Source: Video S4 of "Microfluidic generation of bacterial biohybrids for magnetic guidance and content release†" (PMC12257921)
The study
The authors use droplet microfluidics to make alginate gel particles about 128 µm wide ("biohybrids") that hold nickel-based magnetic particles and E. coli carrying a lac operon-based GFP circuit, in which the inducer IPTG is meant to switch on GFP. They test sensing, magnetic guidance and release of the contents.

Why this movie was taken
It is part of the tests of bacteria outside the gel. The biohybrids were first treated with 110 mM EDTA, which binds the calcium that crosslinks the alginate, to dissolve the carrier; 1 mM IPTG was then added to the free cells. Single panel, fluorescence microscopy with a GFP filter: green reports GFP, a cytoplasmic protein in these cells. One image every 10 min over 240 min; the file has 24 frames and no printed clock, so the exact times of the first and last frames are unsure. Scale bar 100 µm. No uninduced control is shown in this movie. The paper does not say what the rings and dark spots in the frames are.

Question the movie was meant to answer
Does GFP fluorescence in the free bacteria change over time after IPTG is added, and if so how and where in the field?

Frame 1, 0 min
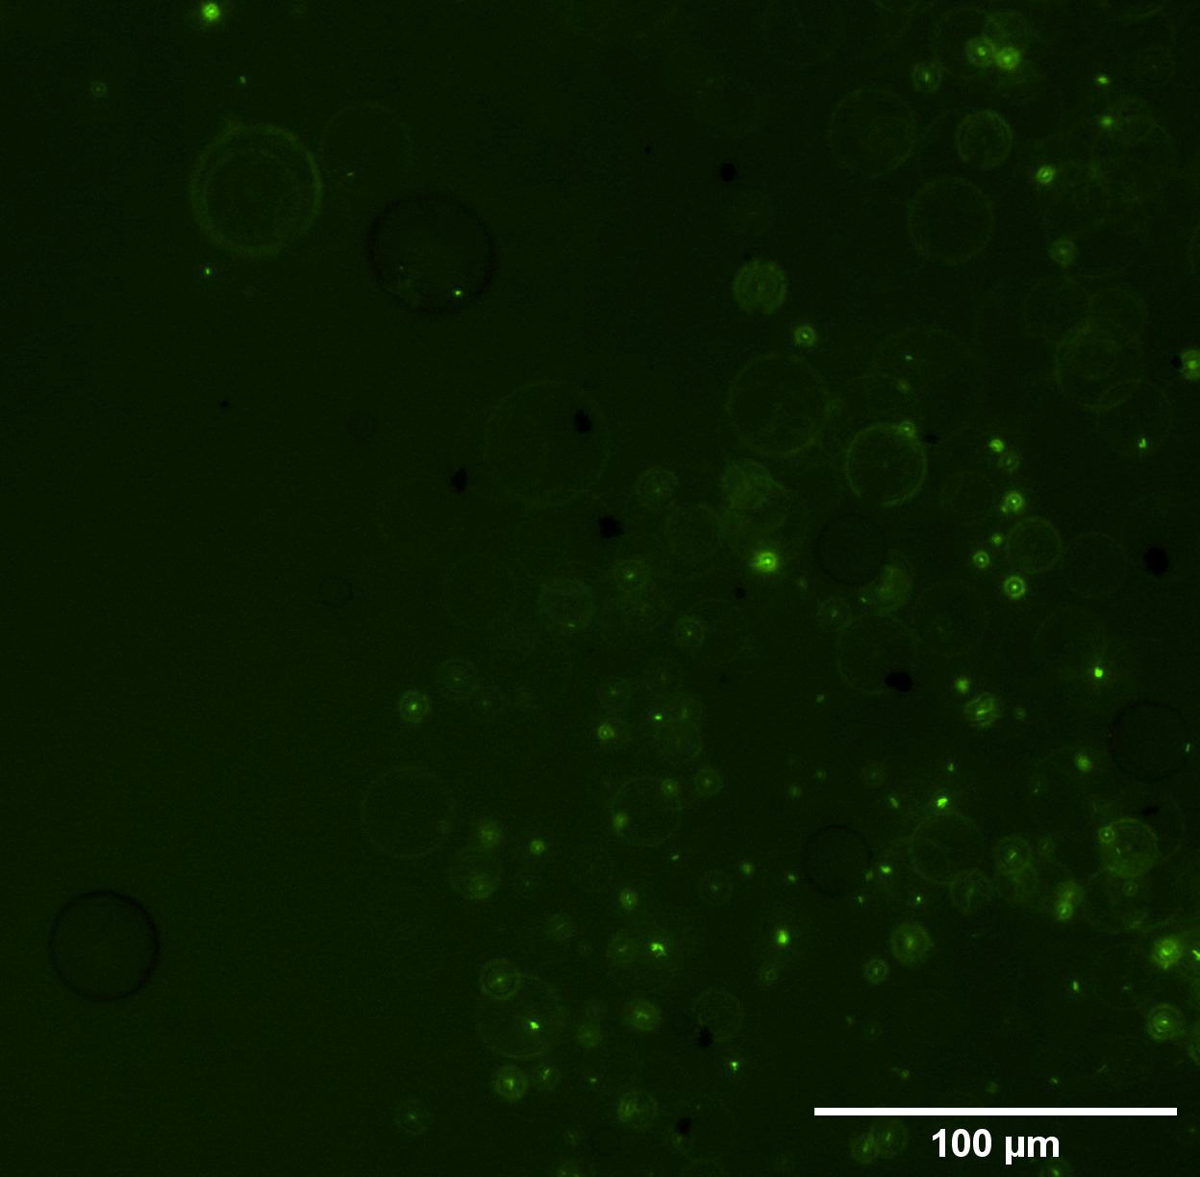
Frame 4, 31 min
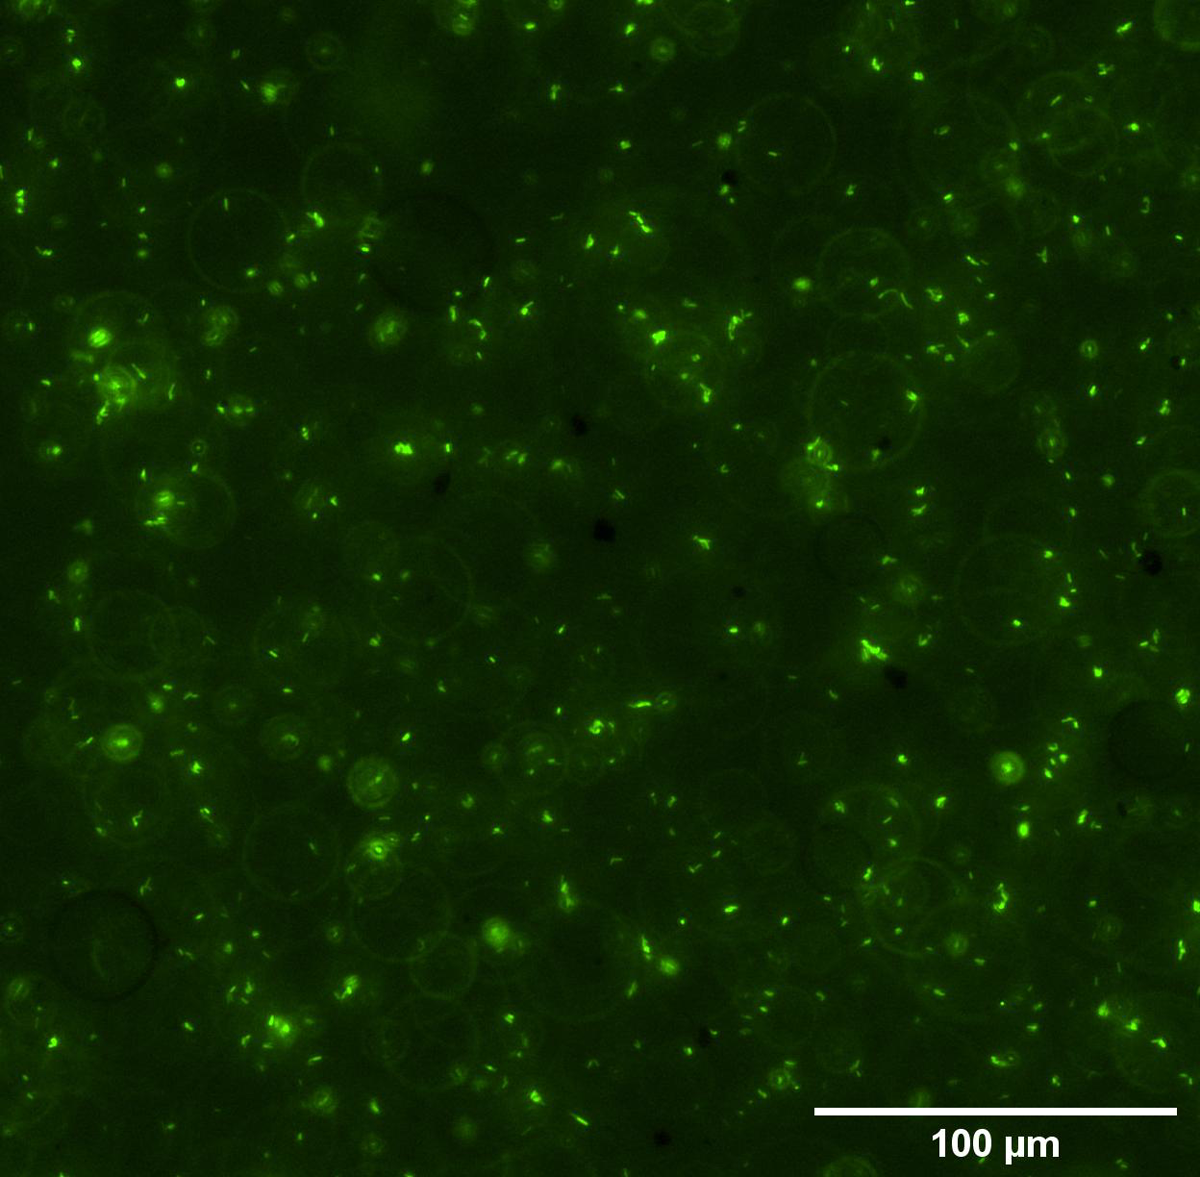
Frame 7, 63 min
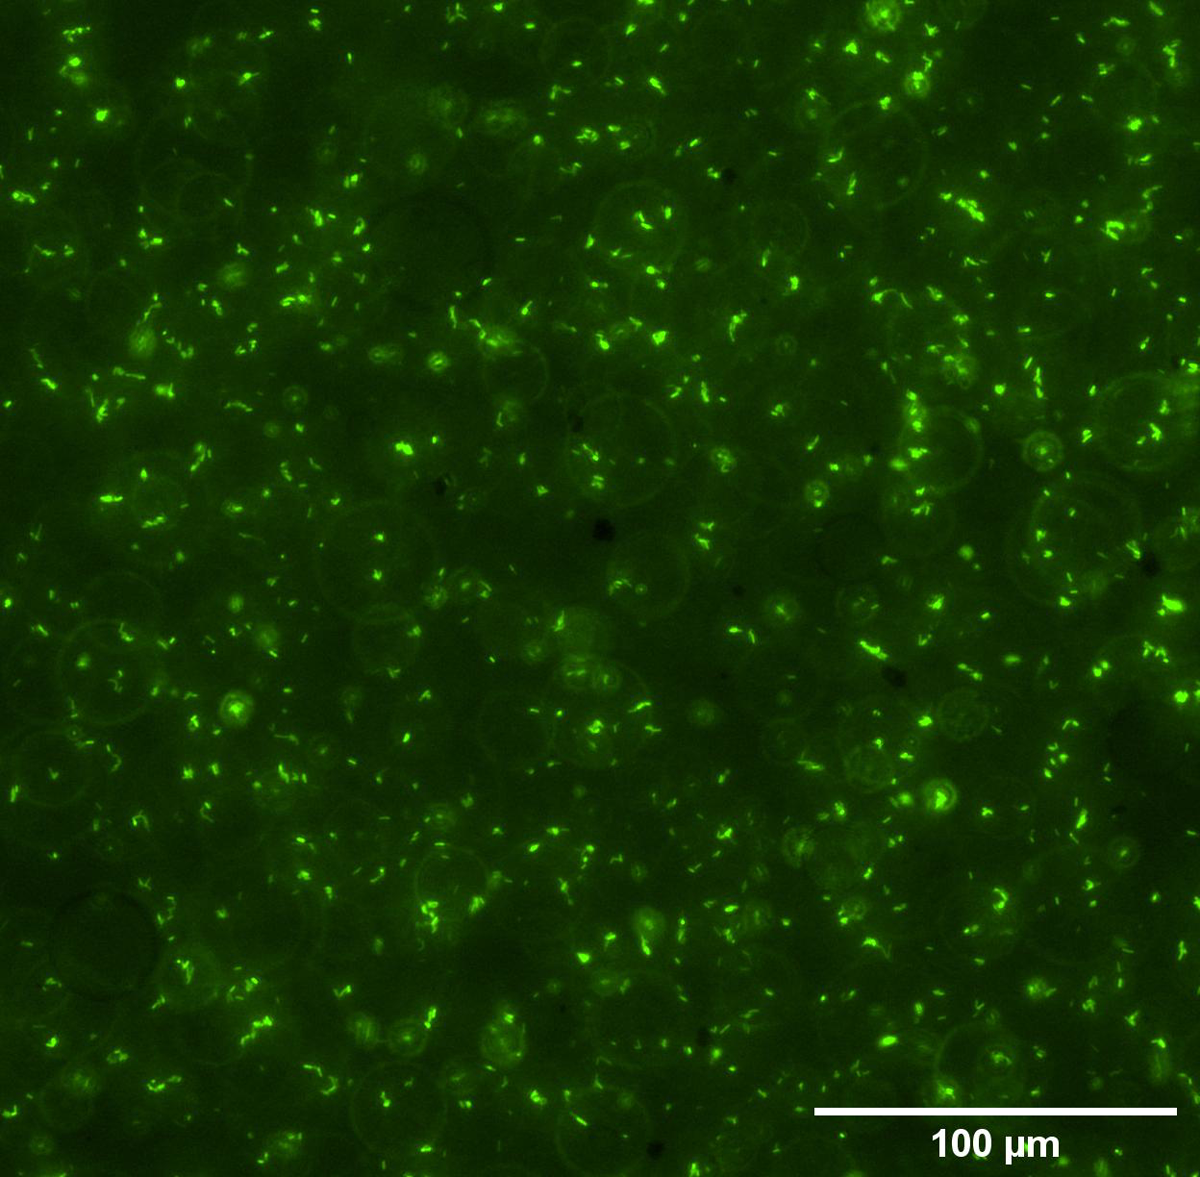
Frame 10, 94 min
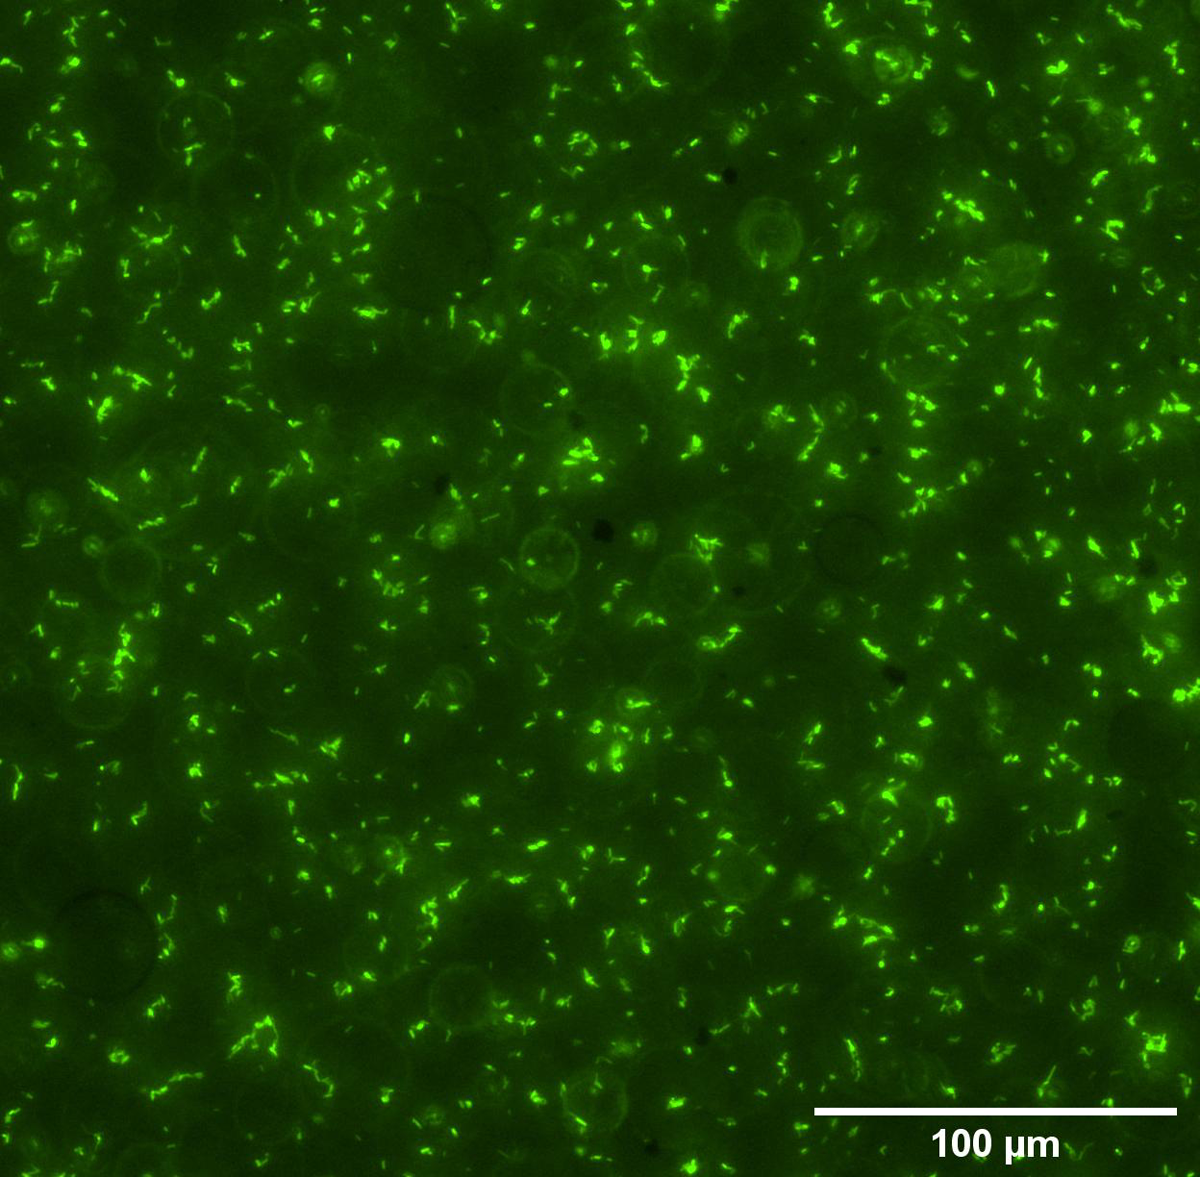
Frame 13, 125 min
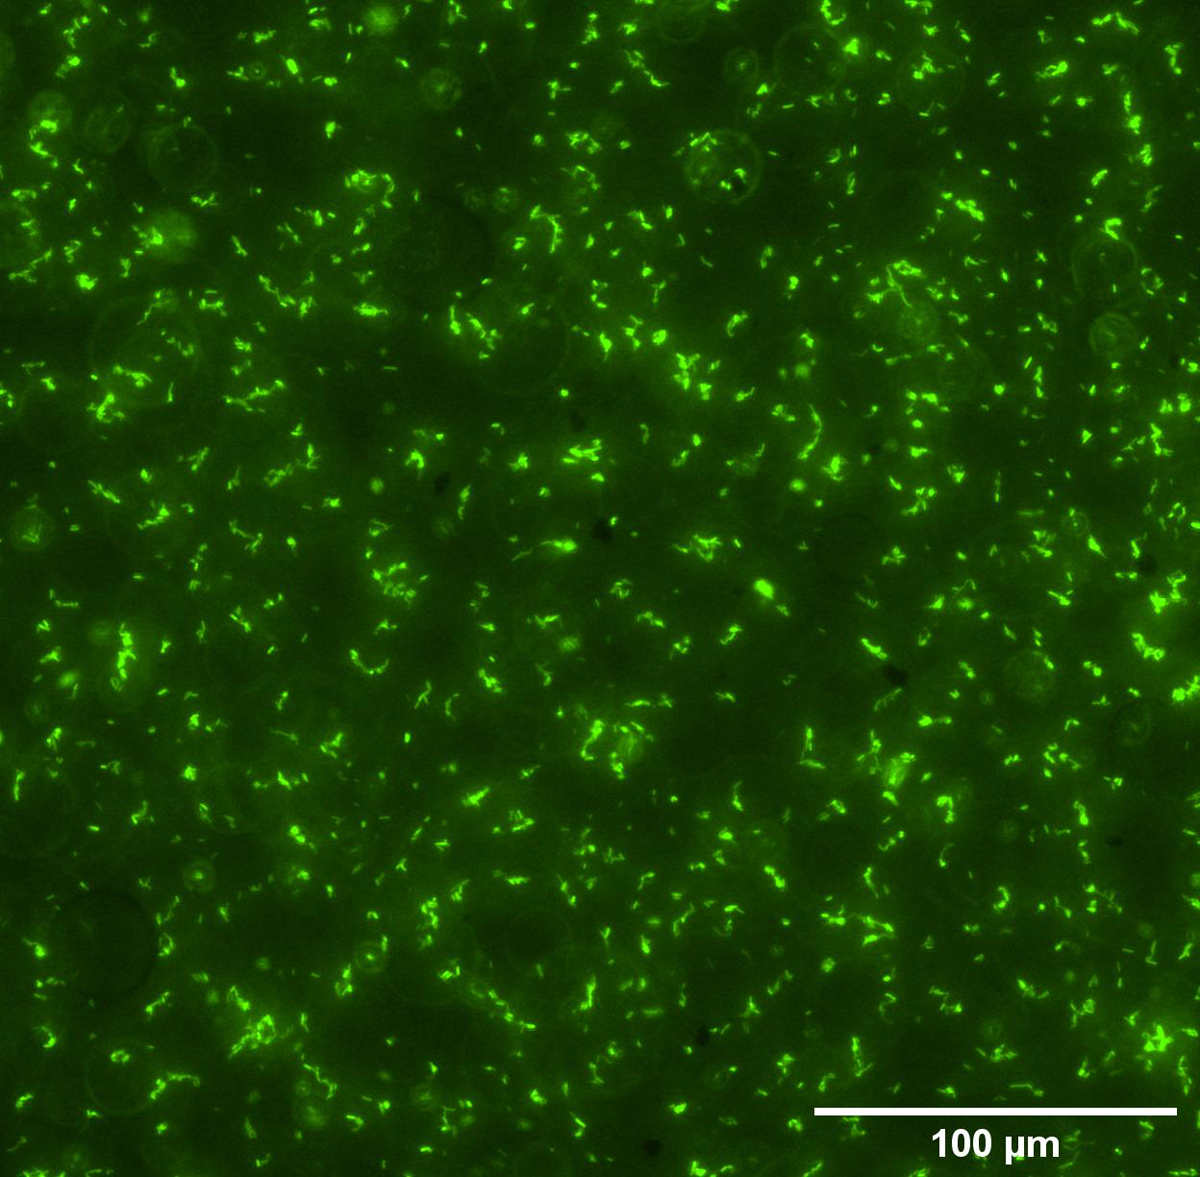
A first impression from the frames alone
Freed cells already contain GFP and do not brighten over four hours in IPTG. Frames and earlier measurements: fluorescent cells exist at 0 min, isolated attached rods stay steady from 31 to about 157 min, and late arrivals are no brighter than early ones. Total signal rises because GFP-containing cells reach focus. Established: lac induction in active cells should raise GFP within tens of minutes. Inference: cells were already at steady expression, were leaky, or could not make more after 110 mM EDTA. A whole-field intensity curve would look like induction although it mostly counts cells.

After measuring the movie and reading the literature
Freed bacteria arrive glowing; most do not brighten
In this one film the picture gets greener mostly because already-glowing bacteria keep landing in the focal plane, while 91 of 95 isolated bacteria followed for over an hour brightened by no more than a fifth, though no film without inducer exists to say why.

What is missing comes first: there is no uninduced free-cell movie, no frame known to precede IPTG, and no free-cell movie without EDTA. The cause of non-response therefore cannot be tested here. What can be seen is where the light comes from.

The film was meant to show bacteria switching on GFP after release from alginate. Fluorescent cells are present in the first frame. Of 95 isolated attached rods followed for at least eight frames, 72 stay within 20% of their starting brightness, 19 fade further, 3 rise by 20-50% and 1 rises by more. An artificial doubling per hour in the same tracks is recovered. In the last quarter to third of the film, 55 of 57 tracked rods are still at or below 1.2-fold. Thin rods do not lengthen 1.5-fold by 62 minutes (0 of 55). Meanwhile total green rises severalfold, at least 77% of it by frame 16 in places not occupied early, and late-filled pixels gain a median 94% of their rise in one step, against 28% for a noise-matched gradual ramp. Gel-bound cells in Video S2 behave oppositely, brightening gradually.

Some measurements speak against a pure arrival account. With no selection for isolated rods, 43 of 392 early footprints rise more than 1.5-fold by frame 12. Of these, 38 do so mainly in one step, which fits neighbours landing on them, but smaller rises cannot be classified. Early-occupied pixels rise 15% before falling, and rods first tracked in frames 13-18 peak 1.26 times higher than the first ones. A minority that induces, especially in clusters, is not excluded.

The likeliest cause is GFP made earlier and retained by cells no longer growing. BL21(DE3) is leaky and chelators injure E. coli, but this is inference. The paper's bulk cells in the same nominal EDTA rise about twentyfold, so EDTA alone is not a sufficient cause. Earlier induction or bleaching could also contribute.

The paper shows part of this: fluorescent cells at 0 min in Fig. 2e, and induced and uninduced traces overlapping until about 150-200 min in Fig. 2f, with leakiness and an EDTA plateau acknowledged. It presents this video as expression and does not mention arrivals. Its 360-minute result, from other regions and a longer run, is not refuted.

Result: a familiar settling confound in one movie, with a possible but untested arrest behind it. Decisive test: tracked cells with and without IPTG and EDTA, from before inducer, with a constitutive second colour.

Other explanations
A. Induced before frame 1 and already at plateau. For: the IPTG-to-imaging delay is not given. Against: bulk takes about 150-220 min to taper. About 20%, overlapping with the main explanation.

B. Steady expression balanced by growth dilution. For: would be flat. Against: 0 of 55 rods lengthen 1.5-fold by 62 min. About 5%.

C. Synthesis hidden by photobleaching. For: slow loss in most rods. Against: must nearly cancel induction in 91 of 95 rods; S2 brightens, but exposures may differ. No bleaching control. About 10%.

D. Selection. For: clusters and merging rods are left out, and unselected footprints include more risers (85 of 392 above 1.2x). Against: risers above 1.5x are mostly step-like; spiked brightening is recovered. A minority that truly induces in clusters is not excluded. About 10%.

E. Late induction. For: Fig. 2f separates induced from uninduced mainly after about 150-200 min and runs to 360. Against: in frames 16-24, 55 of 57 rods are at or below 1.2x and stayers' median is 0.82. A still later response is beyond this film. About 15%, overlapping.

F. Autofluorescence in the dimmest rods: no non-GFP control; under 10%.

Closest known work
Nearest: PMC12257921 (source, opened). Same experiment; reports fluorescence at 0 min, leakiness and an EDTA plateau; differs in reading the video as expression, with no arrival analysis.

Nearest outside: PMC4574001 (opened): BL21(DE3)/pET cells in LB make GFP fusions without IPTG. Same: fluorescent without inducer. Differs: growing cells that brighten, no EDTA.

PMC8474846 (opened, passages): leaky lacUV5-T7 in BL21(DE3) with EGFP; no chelator or gel.
PMC8788741 (opened, passages): EDTA and other chelants limit E. coli growth; reviews envelope damage; no inducible reporter.
PMC10763504 (opened, passages): metal-starvation responses of E. coli to EDTA at about 1 mM; no reporter induction.
PMC7591722 (search abstract only): Ca-EDTA vs Ca-NTA microgel gelation and viability; not release.

Left as new: only the per-cell reading of this movie (arrival rather than brightening; isolated rods flat and not elongating). My searches found no per-cell tracking after EDTA release, but they were limited to open titles and abstracts.

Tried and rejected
Threshold-based rod sums were biased by rising background; fixed apertures replaced them. Raw i/i0 for early rods reaches 1.10 at 70 min while the corrected value is 0.99, then falls to about 1.0: background can mimic a small early rise but not Fig. 2f's late one. The ideal-ramp value of 7% was too generous; a noise-matched ramp gives 28%. The step test fails for footprints rising 1.2-1.5x. The sharp-arrival filter sat at the detection floor. Growth as the source of rising area was rejected for thin isolated rods by their length, not for clusters. A first Video S2 script returned nothing and was rerun. S3 viewed at six times, not quantified; S8 has no GFP channel.

